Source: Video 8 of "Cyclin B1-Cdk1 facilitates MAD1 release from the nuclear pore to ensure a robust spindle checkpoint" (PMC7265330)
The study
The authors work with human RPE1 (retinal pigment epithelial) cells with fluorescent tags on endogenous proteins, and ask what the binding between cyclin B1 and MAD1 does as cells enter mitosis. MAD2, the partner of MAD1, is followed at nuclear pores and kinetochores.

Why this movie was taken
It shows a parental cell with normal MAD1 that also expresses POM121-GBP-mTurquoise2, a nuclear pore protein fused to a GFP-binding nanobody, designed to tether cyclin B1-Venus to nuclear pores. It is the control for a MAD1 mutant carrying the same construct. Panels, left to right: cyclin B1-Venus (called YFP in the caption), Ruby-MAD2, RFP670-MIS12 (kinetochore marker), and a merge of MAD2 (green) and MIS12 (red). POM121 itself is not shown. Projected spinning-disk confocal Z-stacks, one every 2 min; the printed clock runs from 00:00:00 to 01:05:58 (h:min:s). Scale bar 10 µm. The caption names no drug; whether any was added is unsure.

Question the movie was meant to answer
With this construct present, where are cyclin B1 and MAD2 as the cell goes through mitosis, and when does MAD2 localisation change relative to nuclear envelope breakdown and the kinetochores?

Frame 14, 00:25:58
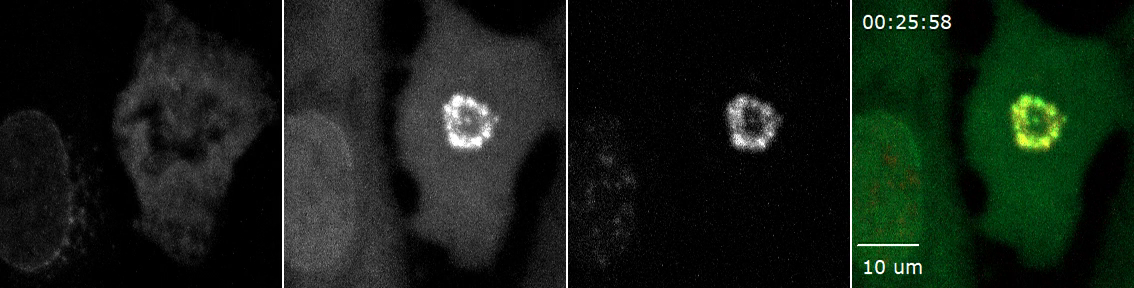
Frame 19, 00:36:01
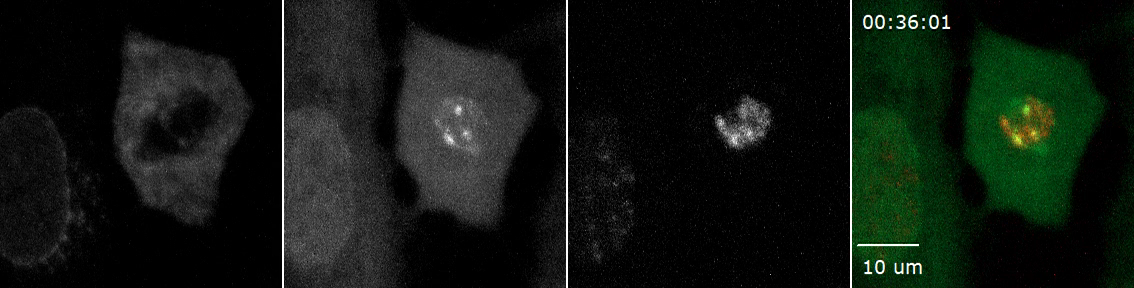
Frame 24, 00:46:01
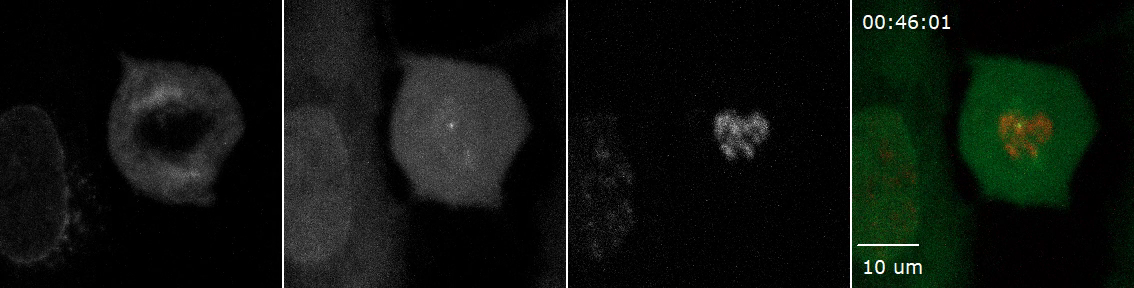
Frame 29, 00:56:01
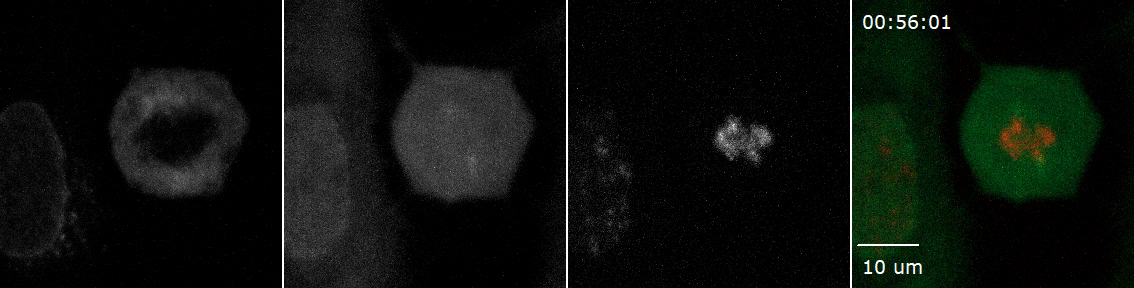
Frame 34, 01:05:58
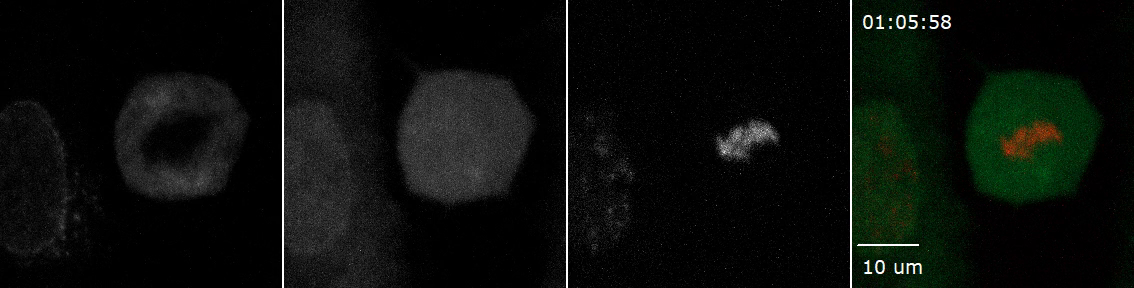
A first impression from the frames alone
Cyclin B1 is almost emptied from the spindle region while MAD2 fills it, yet kinetochores still attach and align. Seen: cyclin B1 still has a patch inside the kinetochore ring to about frame 15. Between about frames 16 and 19 the separate dark patches merge into one large dark zone covering the whole chromosome/spindle area. Diffuse MAD2 is not excluded from this zone. Known: untethered cyclin B1 is usually enriched on poles, spindle and chromosomes, and nuclear pore membrane proteins join the mitotic ER, which is kept out of the spindle. Inference: the nanobody may have moved much of the cyclin B1 onto ER membranes, making an unplanned spindle-depletion experiment. MAD2 loss and alignment still proceed, so little local cyclin B1, or other cyclins, may suffice. The clearing also coincides with MAD2 loss, so a change in spindle or membrane organisation could link the two.

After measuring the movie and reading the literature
Tethered cyclin B1 is kept off one spindle
In one of two filmed cells whose tagged cyclin B1 was tied to a nuclear-pore membrane protein, and in none of four cells without the tether, the tagged cyclin was almost absent from the spindle and chromosome region, probably because it stayed on membranes that are normally kept outside the spindle.

First, what is missing. POM121 and ER were not imaged in this movie, there is no mitotic control with POM121 lacking the nanobody, the drug state is unstated, and the second construct cell (V9) does not show the full pattern. The claim therefore rests on 1 of 2 construct cells, against 0 of 4 cells without the construct.

Within that limit the dark zone is real. In Video 8 cyclin B1-Venus in the kinetochore region falls from 1.46 times nearby cytoplasm at frame 8 to 0.58 at frame 16 and about 0.1 after frame 23 (checks agree). Dark patches merge at frames 16-17. Diffuse MAD2 in the same pixels stays at cytoplasmic level, so thickness or crowding by chromosomes is not the reason. Background clipping makes the exact depth uncertain, and a little cyclin remains.

Untethered cyclin B1 behaves in the opposite way. The central spindle region is 1.07-2.34 times cytoplasm in V1, V2, V6 and V7, as Fig. 2C also shows. In V9 the ratio falls only to 0.92-1.0, with patchy exclusion and a persistent bright spot. That cell carries mutant MAD1 and keeps clustered, MAD2-bright kinetochores; stage or weaker tethering might explain the difference, but this is untested.

The likely cause is passive: POM121 is a pore membrane protein, such proteins join the mitotic ER (established knowledge), and ER in RPE-1 cells surrounds a spindle-sized membrane-free zone. Tagged cyclin B1 takes this shape, with caps beyond both poles that MAD2 lacks, and it colocalises with POM121-GBP before mitosis in Fig. 7C. The cause is inferred.

Two parts of the first reader's idea do not hold. This is not shown to be a depletion: only one cyclin B1 allele is tagged, so untagged cyclin is not held. And the link to MAD2 loss is weak, since clearing starts about nine frames before MAD2 begins to fall. Alignment is only partial and attachment was not measured.

I also withdraw a firm kinetochore claim. No cyclin B1 signal is seen on V8 kinetochores, unlike V1, but reversine-treated V6 is also near zero and mutant V2 is unexpectedly positive.

The paper reports the tether before envelope breakdown; I found nothing on where tagged cyclin B1 goes afterwards. The result is a predictable consequence of the construct, useful mainly as a caveat for one filmed cell.

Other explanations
1. Normal redistribution of cyclin B1, or cell variation (about 7%): 0 of 4 construct-free cells show it at comparable stages, but V8 and V9 differ, so one unusual cell is possible.
2. POM121-mTurquoise2 signal in the Venus channel (about 8%): would also look like membrane. Against: free Venus should then still mark poles and spindle. No single-colour control in mitosis; CFP/YFP filters and 445/514 lasers are listed.
3. Unreported drug changing spindle or cyclin location (about 4%): Fig. 7D used reversine plus paclitaxel. V6 and V7, with reversine, have no zone; paclitaxel has no movie control here.
4. Volume or thickness effect (about 2%): MAD2 fills the same pixels.
5. Display clipping (about 2%): deepens the black but does not create the difference.
6. Selective destruction of spindle cyclin (about 2%): whole-cell signal falls, confounded by bleaching, rounding and projection.
The suggested link between clearing and MAD2 loss is a separate claim and weak: the ratio falls from about frame 7, while kinetochore MAD2 holds at 183-193 through frame 16 and halves near frames 18-19. The final merging does coincide; one cell cannot separate cause from timing.

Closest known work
Nearest: PMC9066052 (opened, by search terms): mitotic RPE-1 cells, GFP-Sec61beta absent from a spindle-sized zone with dense ER around it. Same shape; a membrane marker, not cyclin B1.
PMC7265330 (opened): same movie and tether; location after NEBD not described.
PMC6446853 (opened): untethered tagged cyclin B1 stays on poles to metaphase and MAD1 is its kinetochore receptor; opposite pattern.
PMC7298293 (opened): cyclin B1 scaffolds MAD1 at the corona; no membrane tether in passages read.
PMC3594322 (opened): GFP-cyclin B1 on centrosomes, spindle, chromosomes; fragments and mutants.
PMC7265243 (title and abstract opening only): cyclin degron cells, a real depletion.
Left as new: one cell in which nanobody-tethered cyclin B1 shows the ER-like exclusion pattern, as the construct would predict.

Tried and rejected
Kinetochore loss caused by the tether: not established. V8 has no signal and V1 has a clear one, but V6 (parental, reversine) is also near zero (0.03-0.17), and V2 (MAD1 mutant, expected to lack it) reads 0.12-0.88, so the measure is affected by something besides MAD1 binding. The earlier correlation in a check has the same fault (V2 0.20-0.39).
V9: hulls fail before frame 16, and a check lacks enough cytoplasm after frame 16; only a check values from frame 16 are used.
A check: regional ratios and late V8 correlations (0.15-0.49, frames 22-34) come from partly wrong regions.
Polar excess of 1.8-2.8 at equal radius is biased by the elongated zone; replaced by peak-to-peak 1.4-2.0.
A synchronous switch at frames 16-19, and whole-cell cyclin destruction, were rejected or left open. A check returned nothing and was rerun as a check.

